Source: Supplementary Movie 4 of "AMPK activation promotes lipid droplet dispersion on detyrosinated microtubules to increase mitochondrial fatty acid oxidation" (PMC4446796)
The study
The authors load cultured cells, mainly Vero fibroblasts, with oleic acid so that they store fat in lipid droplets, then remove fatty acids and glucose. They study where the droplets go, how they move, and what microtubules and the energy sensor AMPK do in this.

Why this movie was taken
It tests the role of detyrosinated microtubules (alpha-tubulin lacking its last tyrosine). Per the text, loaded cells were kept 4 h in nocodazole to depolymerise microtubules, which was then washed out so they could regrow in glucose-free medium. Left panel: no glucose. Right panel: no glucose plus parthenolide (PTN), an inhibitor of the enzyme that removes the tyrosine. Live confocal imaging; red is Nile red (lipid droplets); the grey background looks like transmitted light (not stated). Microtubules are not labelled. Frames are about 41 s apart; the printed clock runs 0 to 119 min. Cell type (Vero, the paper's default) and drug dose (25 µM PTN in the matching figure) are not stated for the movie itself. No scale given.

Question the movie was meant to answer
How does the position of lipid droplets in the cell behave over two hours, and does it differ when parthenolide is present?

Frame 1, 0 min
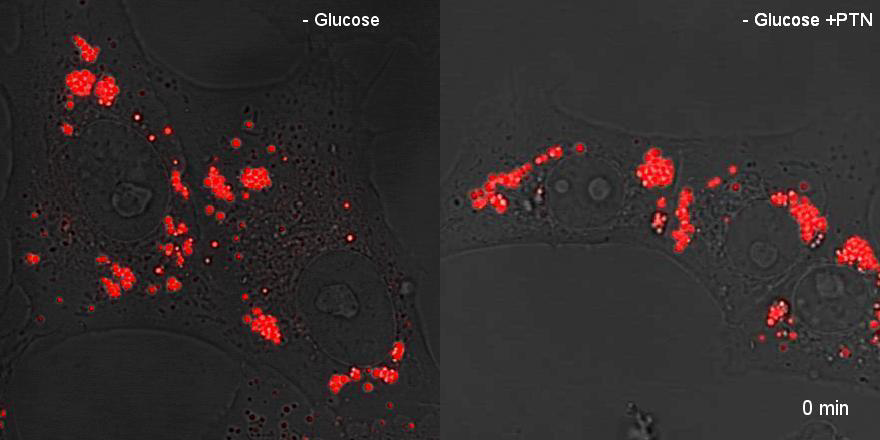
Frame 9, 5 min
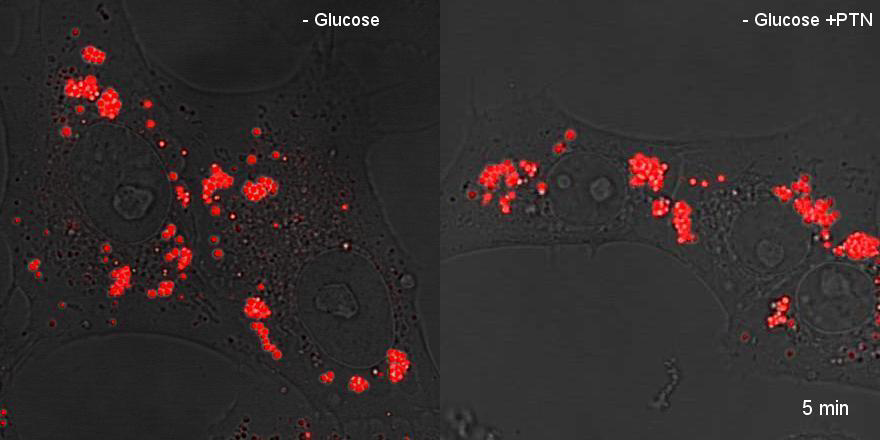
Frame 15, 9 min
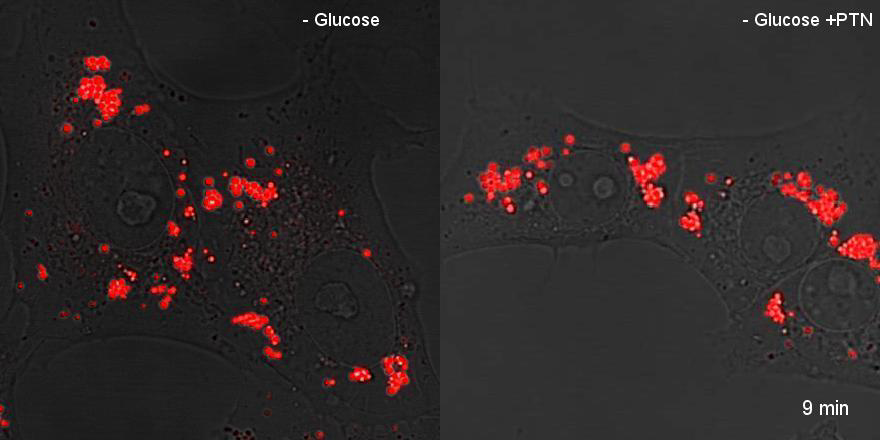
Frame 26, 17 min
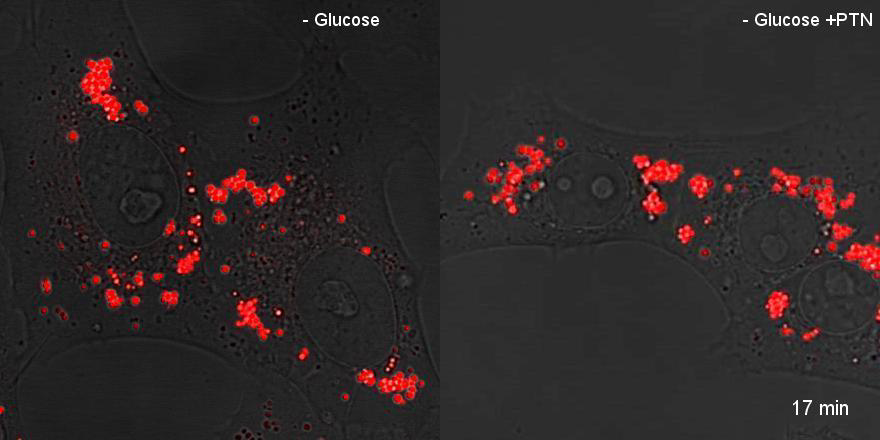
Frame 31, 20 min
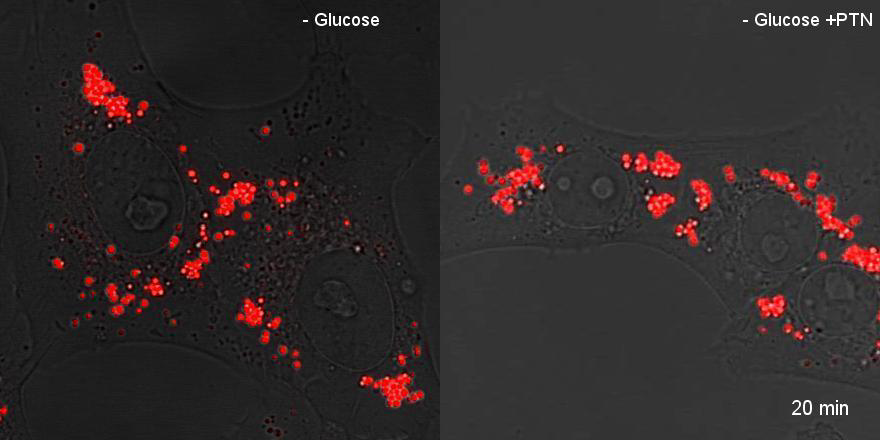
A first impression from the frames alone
A few single droplets seem docked to the moving nucleus while the other droplets are rearranged. In nearly every sampled frame a lone droplet sits at the same place on the outer upper rim of the upper nucleus, although that nucleus travels about one nuclear width. A second does so at the lower-left rim from about 9 to 61 min, then drifts off. A third stays at the lower-right rim for about half an hour. Their offsets from the nucleolus change little while nearby clusters split and fuse within minutes. This suggests a subset of droplets held at the nuclear envelope or perinuclear ER rather than carried by motors. If so, some counted 'singles' are anchored, not released. The notes describe files along nuclei but not individual long-term docking.

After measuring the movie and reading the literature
Four fat droplets travel beside one moving nucleus
Beside the one nucleus that travelled far in this movie, four individual fat droplets stayed at its edge for 32 to 63 minutes each, but they slid along the edge and nearby cell material was partly carried along too, so attachment to the nucleus is not shown.

What cannot be tested comes first. The movie has no marker for membrane, ER or microtubules, one focal plane, and only one nucleus that travels far. None of the four other movies opened offers a moving nucleus, and the parthenolide nuclei hardly move. Attachment and its cause are therefore untested.

What is seen: four individual droplets beside that one nucleus. It moved about 100 px, roughly 18 µm, while the neighbouring nucleus shifted about 5 px, so this is not stage drift. Full-rate tracking finds the same droplet at each site, not a succession. A, B, C and D (D was missed by the first reader) stay within 10 px of the rim for about 61, 51, 32 and 63 min.

The reader's 'same place throughout' needs correcting. A starts 14-22 px off the rim and later leaves it slightly. All four slide 15-28 px along the rim, C and D in opposite senses, which nuclear rotation cannot explain; B lags its nucleus by a third.

Is the rim special? Evidence is mixed. For: rim droplets follow the nucleus with slope 0.9-1.0, against about 0.4 beyond 20 px when linked in the laboratory frame; per-track slopes drop sharply just outside 10 px; rim tracks last longer (69% against 36% or less). Against: with nucleus-frame linking the gradient almost vanishes for isolated droplets; droplet-free texture at the rim also follows, at 0.63-0.75, with overlapping intervals but poor matching; and A followed equally well before arrival (0.94) as beside the rim (0.84). Three distant droplets are as quiet, though they lie on the neighbouring cell's side.

My inference, at about 60%, is that these are non-motile droplets in perinuclear cytoplasm or ER that the nucleus carries with it. That keeps the 'perinuclear ER, not motors' half of the first interpretation and leaves docking at the envelope unproved. Pushing may help at the leading edge but does not explain A and D behind. A ring of detyrosinated microtubules, seen in the paper's own images soon after washout and absent with parthenolide, is an attractive but untested trap.

The paper prints this movie but marks only clusters. Perinuclear droplets in starved yeast, nuclear indentation by droplets and droplet-ER tethering are known. What is left as new is small: single droplets followed beside one travelling nucleus.

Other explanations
1. Specific anchor at the outer nuclear envelope (about 12%). For: slope near 1, long dwell, step-like fall in per-track slope beyond 10 px, and trailing-side A and D follow a receding nucleus. Against: 4 of 4 slide, A co-moved before contact, B lagged by a third.

2. Trapping in the perinuclear ring of detyrosinated microtubules (about 8%). For: rings seen in Fig. 3a and Supp. Fig. 5a, re-formed 1.5 h after washout and absent with PTN; a ring would allow sliding. Against: no microtubule label here, ring not seen in all cells of that panel, and the PTN half cannot test it.

3. Pushing by the advancing nucleus (about 10% as main cause). Plausible for B and C on the leading side; it does not explain A and D.

4. Projection: droplets above or below the rim rather than touching, or other causes (about 10%). A goes out of focus around frames 150-170; single plane.

5. Replacement by other droplets, and stage drift: excluded by full-rate tracking and by the lower nucleus shifting only about 5 px.

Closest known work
Nearest opened: PMC4988446 (passages). In starving yeast, droplets concentrate at perinuclear ER beside the nucleus-vacuole junction. Same: perinuclear droplets in starvation. Differs: yeast, site of biogenesis, no moving nucleus.
PMC10120019 (passages opened): oleate-induced droplets indent hepatocyte nuclei. Same: mechanical droplet-nucleus contact. Differs: no individual droplets followed with a moving nucleus in the passages read.
PMC9527339 (passages opened): review; liver droplets tether to an ER-mimicking membrane. Differs: in vitro, no nucleus.
PMC5748981 (abstract only): yeast droplet subpopulation at the nucleus-vacuole junction.
PMC7759381 (abstract only): organelles and microtubules co-move in frog egg extract.
Left as new: time-resolved following of single droplets beside a travelling nucleus in a cultured mammalian cell (4 droplets, 1 nucleus). Not found in seven searches, which match titles and abstracts only.

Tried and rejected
A free ellipse fit was captured by curved lines left of the nucleus and discarded; a bounded fit was used. Nucleus-frame linking alone was rejected as evidence because it favours droplets that follow the nucleus; it is reported beside lab-frame linking, which has the opposite bias. Low motility as a rim-specific sign was rejected because 3 distant droplets are equally slow. The 60 s movies and the PTN half cannot test nuclear following.

